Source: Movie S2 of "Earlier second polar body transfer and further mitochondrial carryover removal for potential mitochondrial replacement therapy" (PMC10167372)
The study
The authors work with mouse and human eggs fertilised by sperm injection (ICSI). They move the second polar body (PB2), which carries nuclear material, from one egg into another whose own female nuclear material has been taken out, and test a protocol called ePB2T-SRR (early PB2 transfer with secondary residue removal). The aim is to limit the donor mitochondria that come along.

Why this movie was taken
To demonstrate the operation in mouse oocytes; a title card says so. It is an edited film with captions naming numbered steps. The view is greyscale transmitted light, with no fluorescent marker described. Methods: work in medium with cytochalasin B under a spindle observation microscope, using flat biopsy needles (15 and 12 µm) and inactivated Sendai virus for fusion. Mouse tests used C57BL/6 cytoplasm donors and BALB/c PB2 donors; the strains filmed are not stated. The red patches are not explained. A white scale bar is drawn, length not given. No clock; real timing unknown.

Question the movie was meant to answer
How is each captioned step carried out, and what do the egg and the handled pieces look like during it?

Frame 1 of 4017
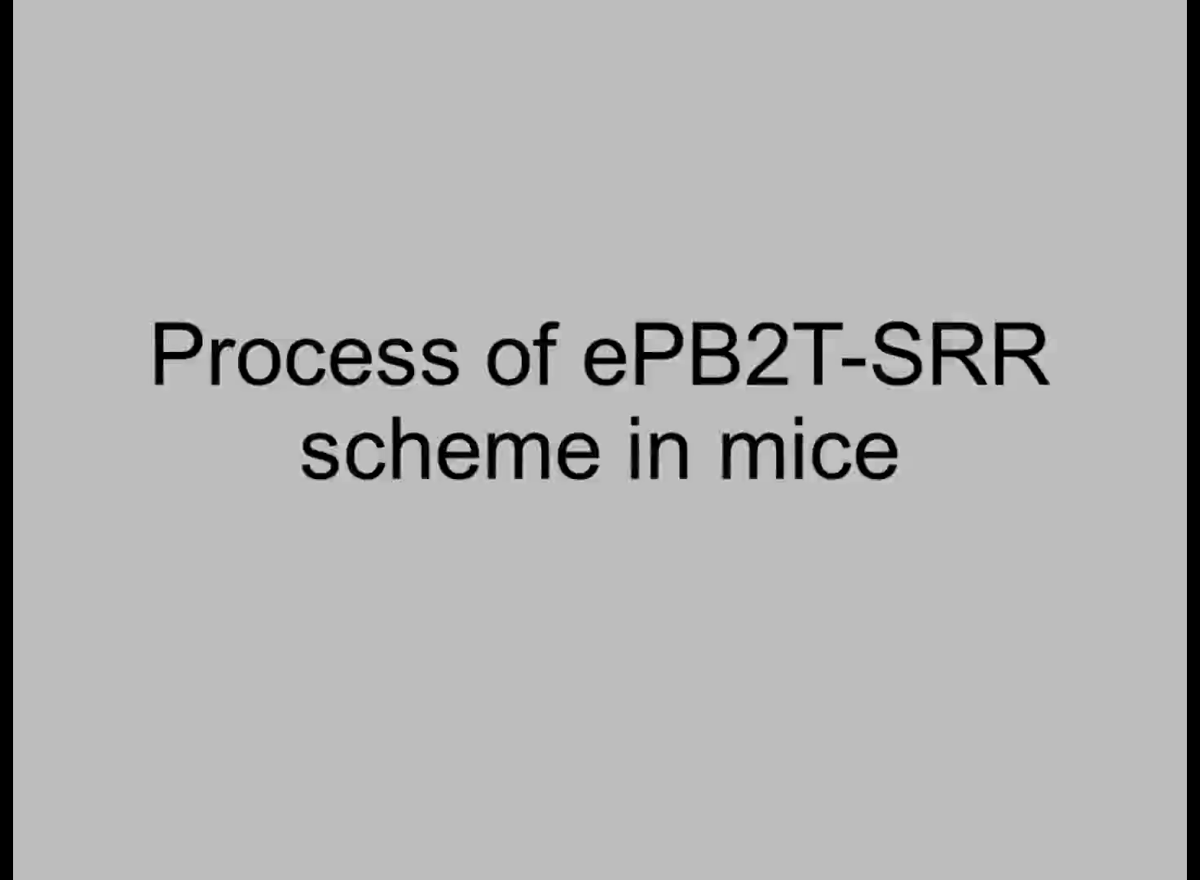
The system is the mouse egg just after sperm injection, as it finishes meiosis. In mouse eggs generally, sperm-triggered calcium oscillations release the metaphase II arrest: sister chromatids separate on a spindle anchored beneath the actin-rich cortex, and a very unequal division pushes one set into the second polar body (PB2). The other set stays behind to form the female pronucleus, opposite the sperm-derived male one. PB2 therefore carries a haploid maternal genome much like the egg's own, but in a tiny cytoplasm with few of the egg's mitochondria, all inside the zona pellucida.

The protocol exploits that asymmetry. A recipient egg loses its own female chromatin, keeps its mitochondria and sperm genome, and receives a PB2 from another egg. Cytochalasin B blocks actin polymerisation so the cortex deforms around a needle instead of tearing, and the fusion proteins of inactivated Sendai virus merge the membranes. "Early" transfer probably means taking PB2 while its spindle is still present, and residue removal presumably trims donor cytoplasm further.

No egg is visible yet: the frame is only the title card naming ePB2T-SRR in mice, so the cells' starting state cannot be judged.

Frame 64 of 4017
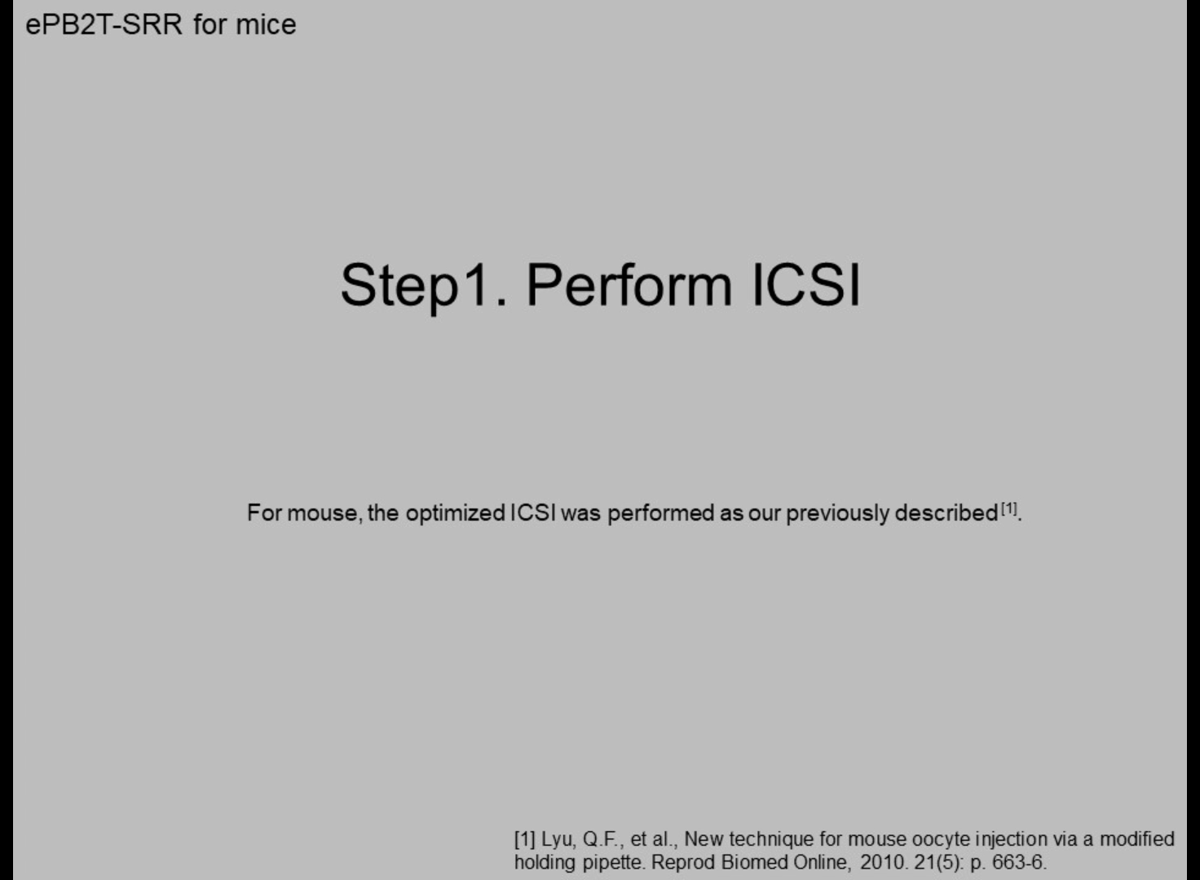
The mouse egg's starting point is now named: it will be fertilised by ICSI, which places a sperm directly in the cytoplasm of an egg waiting at metaphase II. This is still a caption card, citing the group's 2010 injection method with a modified holding pipette, so no egg or sperm has been seen and the earlier account stands untested.

ICSI bypasses zona penetration and membrane fusion, but not activation. In mouse eggs generally, phospholipase C zeta released from the sperm generates IP3, which drives the calcium oscillations that destroy cyclin B and release the arrest. Injection therefore gives each egg a known start time, and PB2 usually emerges within an hour or two, which probably helps the operators catch it early. The mouse egg's membrane is elastic and reseals poorly after puncture, so many eggs lyse, which is probably why an optimised injection is cited.

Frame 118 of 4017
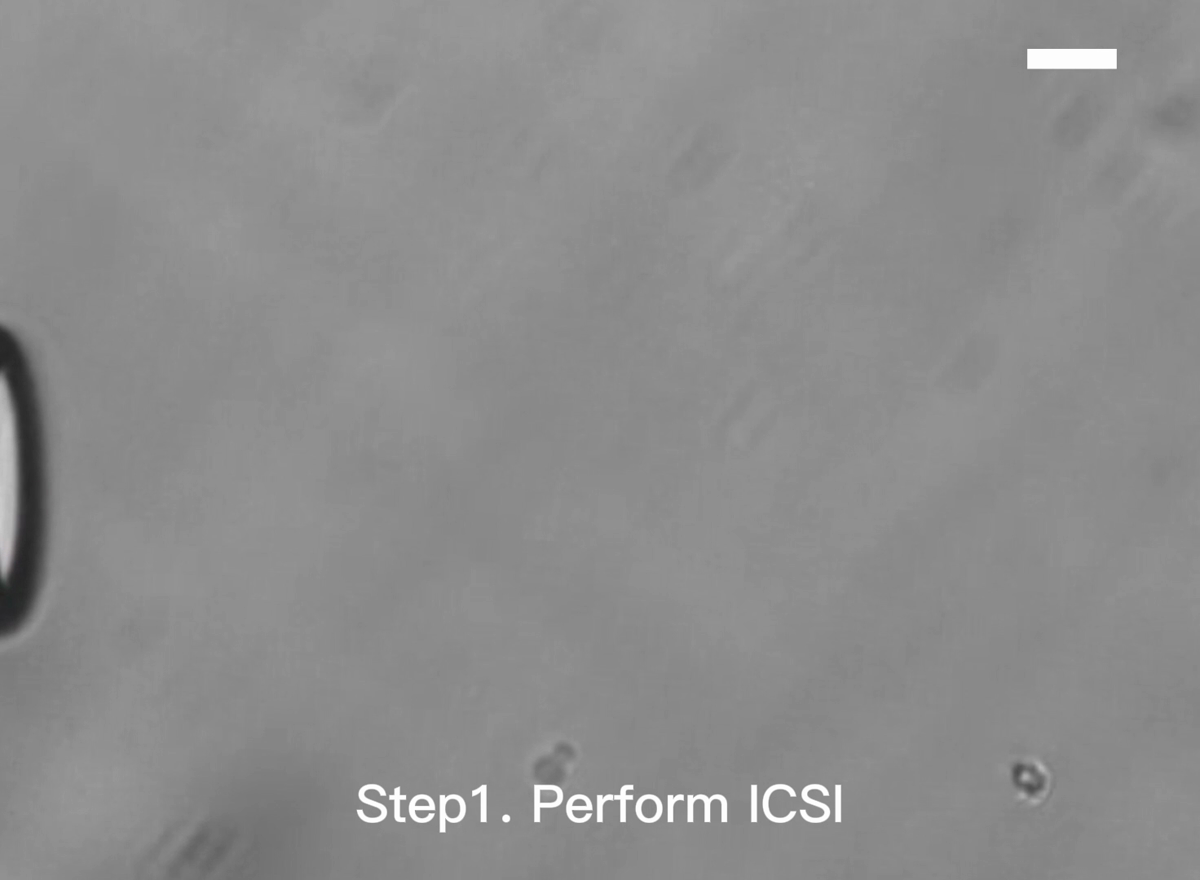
The mouse egg has still not come into view, so fertilisation has not begun on screen. The film has cut from the caption card to live medium, where a wide, thick-rimmed tip, probably the holding pipette, and a much thinner, defocused tube, probably the injection needle, face each other across the field. The needle is then gone and the pipette's rim sits at the edge, leaving space for an egg. The few small particles nearby are too indistinct to be called sperm heads, and none can be made out in the blurred needle.

The pipette matters because of how the egg is built. Suction acts on the zona pellucida, a stiff glycoprotein coat, and holds the softer cell inside it steady. During injection the egg's elastic membrane tends to stretch ahead of the needle rather than break, so the sperm can end up in a membrane pocket outside the cytoplasm, where its phospholipase C zeta could not activate the egg. The modified pipette probably supports the egg so that the needle can travel deep enough to break that membrane, but nothing here tests this yet.

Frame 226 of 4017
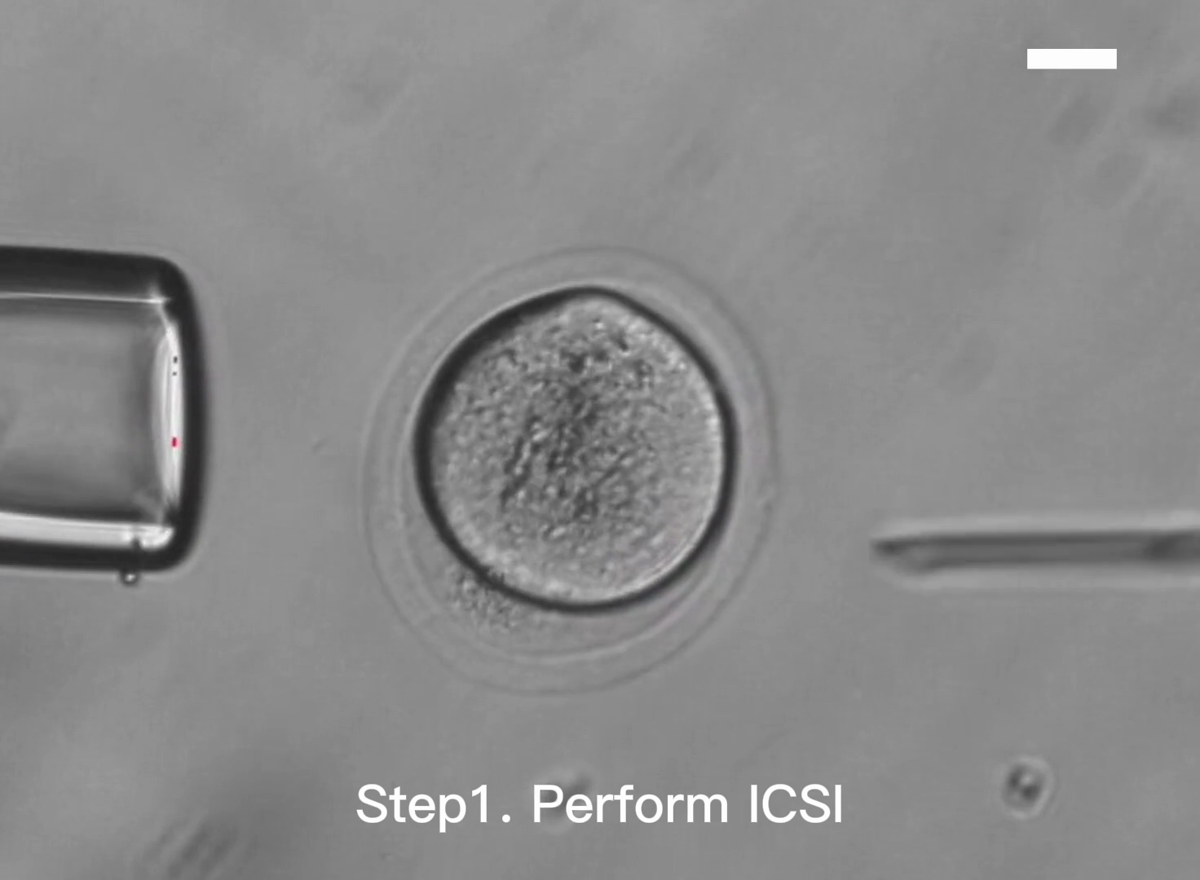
A mature mouse egg, not yet injected, is being turned into position for the sperm. It is a round, granular cell with no visible nucleus, as expected at metaphase II, when the chromosomes sit condensed on a spindle. A grainy cluster beneath the zona is probably the fragmented first polar body, which often breaks down early in mice.

As the needle works alongside, the cluster moves around the egg and a low cortical bulge comes to the top. The two shift in the same direction, so the egg is rolling rather than changing shape. In mouse eggs the metaphase II spindle often lifts the actin-rich cortex like this. If this is the spindle, it lies almost opposite the cluster, so the first polar body has probably drifted. Turning it off the needle's path would protect the chromosomes.

The red patches also fall on the glass pipette, so they do not mark a cell structure. No puncture has occurred, so activation has no trigger yet.

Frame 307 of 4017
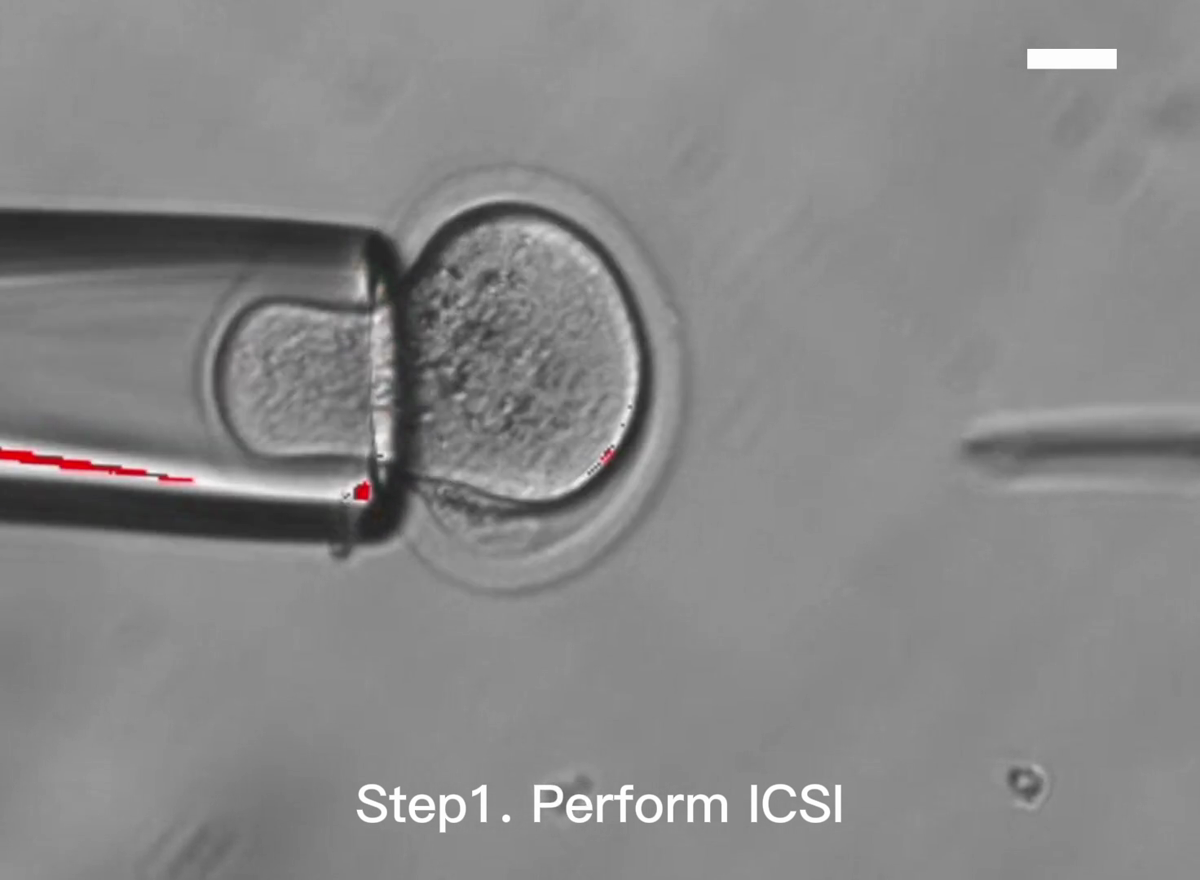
The egg deforms without breaking: suction draws a rounded tongue of zona and granular cytoplasm into the holding pipette, while the rest of the cell stays outside. The zona bows inward first and the cytoplasm follows; the tongue lengthens quickly, then nearly stops. The membrane stays smooth around both lobes with no visible leakage, so cytoplasm has flowed from one to the other within an intact cell. This corrects my picture of the zona as a stiff shell gripped from outside, because it is compliant enough to be drawn in here.

The tongue gives the egg a longer axis facing the needle. That probably lets the needle travel further into the cell and pull the elastic membrane taut enough to break, which supports the earlier idea about the modified pipette.

The presumed polar body debris remains beneath the zona outside the mouth. The cortical bulge is no longer distinct, so the spindle's position is now uncertain. The needle has not entered, so fertilisation has not begun.

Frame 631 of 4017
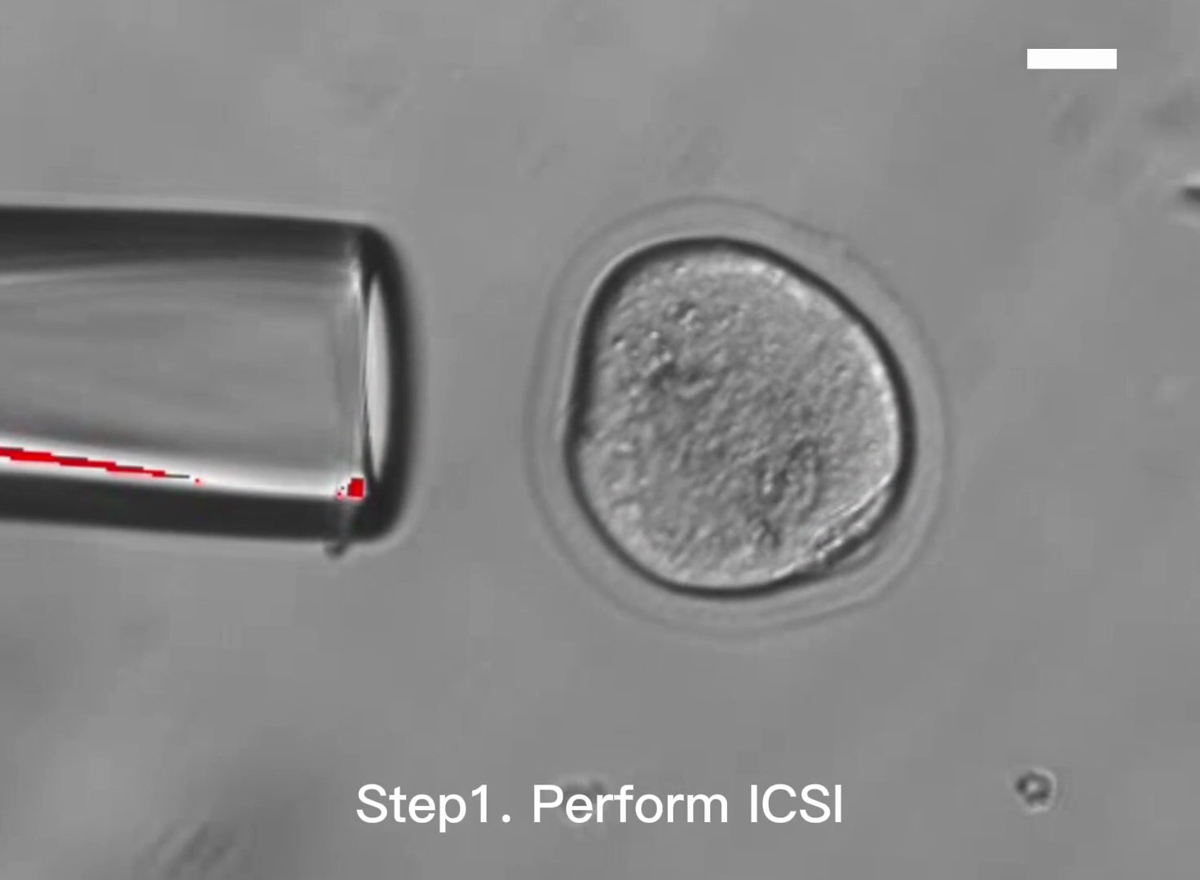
The egg has been punctured, has probably received a sperm head, and survives. The needle first pushes a deep, pointed dimple of cortex ahead of it; the dimple vanishes as the tip reaches the tongue, which lengthens slightly. Suction follows: a dark speck, possibly the sperm head, retreats up the needle with a front of granular egg cytoplasm behind it. Cytoplasm entering the needle means that the stretched membrane had broken by then. The tongue gives the needle the depth for this, as the earlier idea about the modified pipette proposed.

The flow then reverses. Granular material runs back down the needle, and a dark, jagged body appears just outside the opening and stays in the tongue as the needle leaves. It is about 7–8 µm long if the scale bar is 20 µm, close to a mouse sperm head. It is therefore probably the sperm, although the speck left the field in between and disturbed cytoplasm could look similar.

The near face bulges out again after withdrawal, with only a faint wisp trailing from the needle, so the membrane has probably resealed. Once suction ends, the tongue's cytoplasm flows back and the egg rounds up, though one side remains flattened. Phospholipase C zeta can now begin activation; mouse sperm lacking it cause no calcium change after ICSI (PMC5778054). No PB2 is visible yet.

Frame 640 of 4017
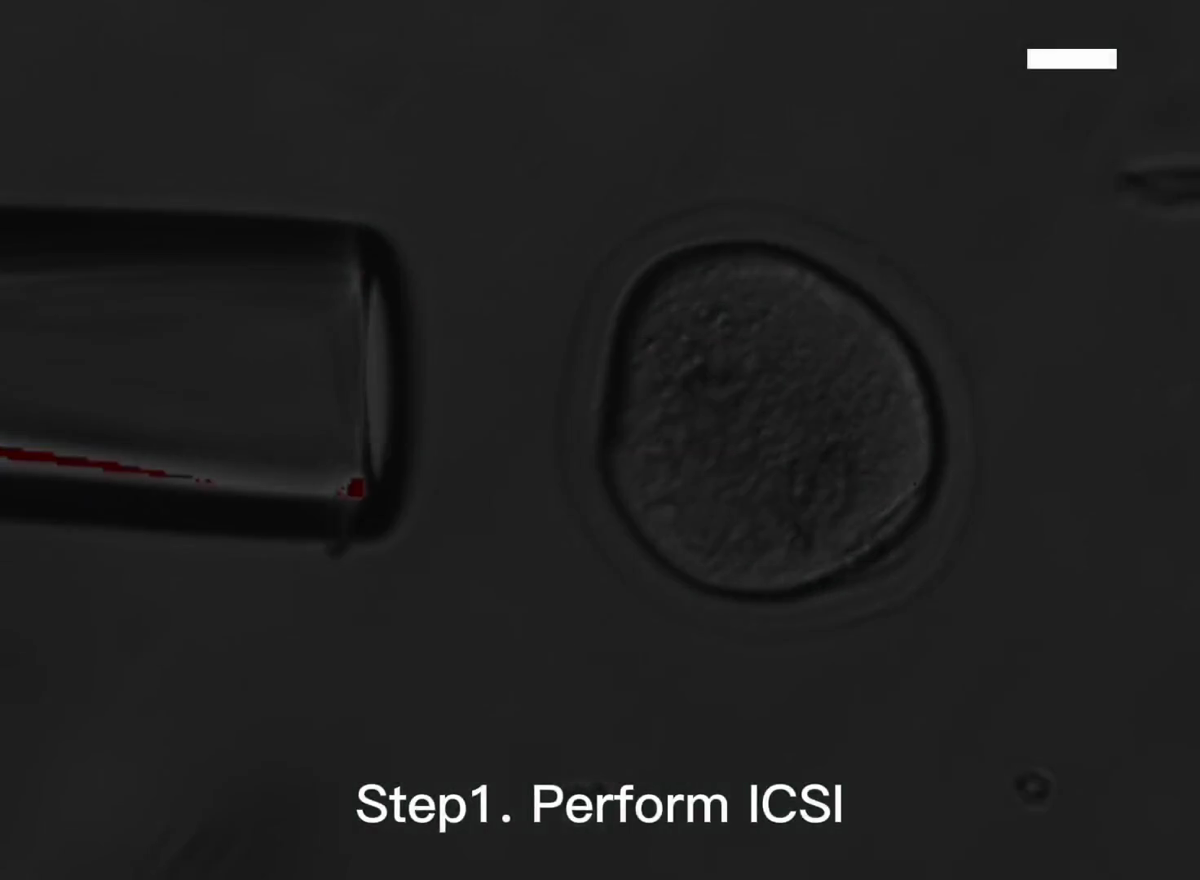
The injected egg stays intact but has not visibly advanced through meiosis. It drifts a little farther from the holding pipette, with the debris beneath the zona keeping its place on the cell, so the egg is being carried by the medium, probably by outflow from the pipette, without rolling. Its outline remains smooth, with no leakage or swelling. That fits a resealed membrane, although this clip is too short to exclude later lysis.

The side facing the pipette is still flattened. The quick return of the tongue's cytoplasm was therefore not followed by full rounding, probably because the cortex and zona relax more slowly than the cytoplasm flows.

The darkening affects the whole view and is an edit closing the step, not a change in the cell. Activation, if it has begun, gives no visible sign here, and PB2 formation would need far longer than these few frames.

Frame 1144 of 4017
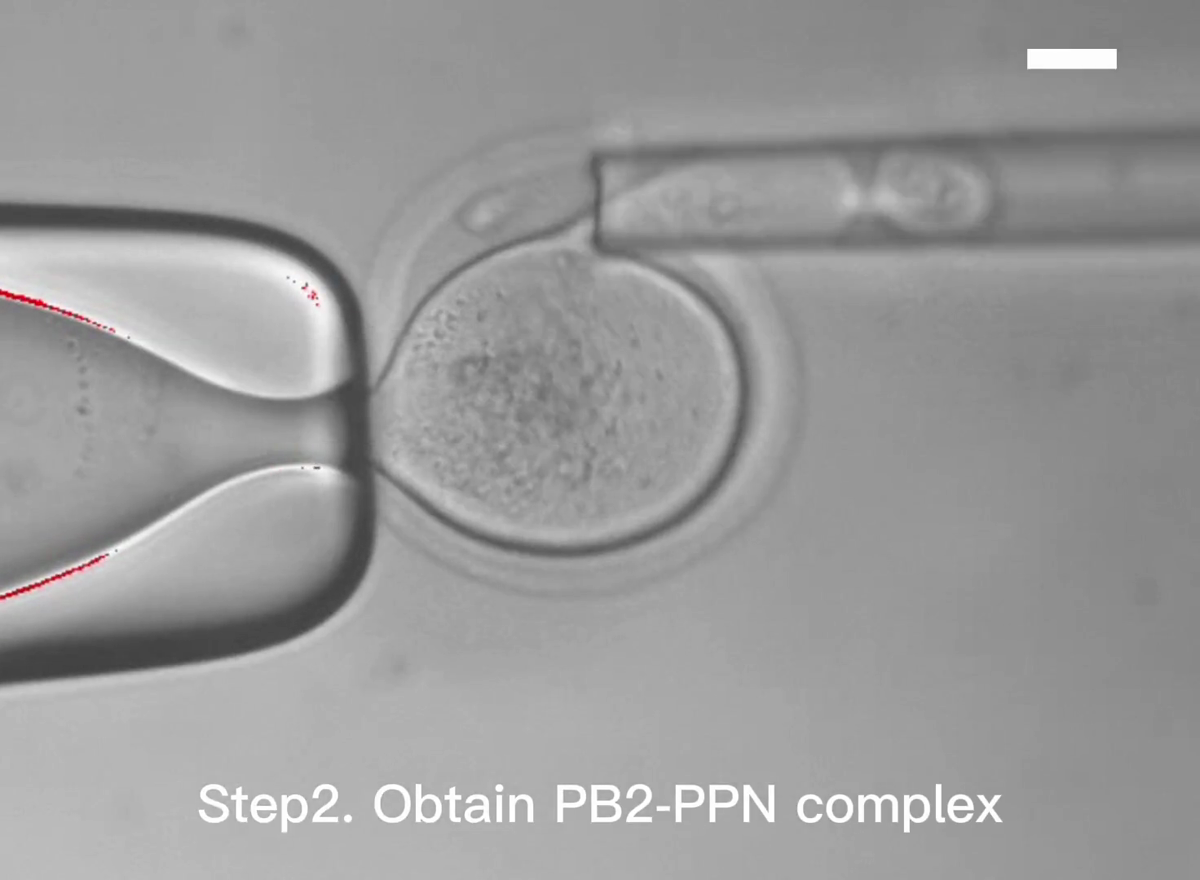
The fertilised egg has completed its unequal division, though probably not full separation: PB2 sits on its surface, after a cut in filming that may also have changed eggs. This supports the inference that ICSI triggers activation.

The egg is turned until PB2 lies at the top, and the microlaser opens the zona beside it, leaving cell and PB2 intact. The needle enters the gap and takes PB2 first, then draws out a longer lobe of egg cortex and cytoplasm. A thin neck still joins the two, and the lobe tapers into the egg without visible leakage. The neck is probably the telophase bridge, a spindle remnant that would tow the egg's own chromatin out behind PB2. A small round body in the lobe may be that forming nucleus; "PPN" probably means pre-pronucleus.

Cytochalasin B probably lets the cortex stretch this way. A separate fragment, probably the first polar body's, stays beneath the zona.

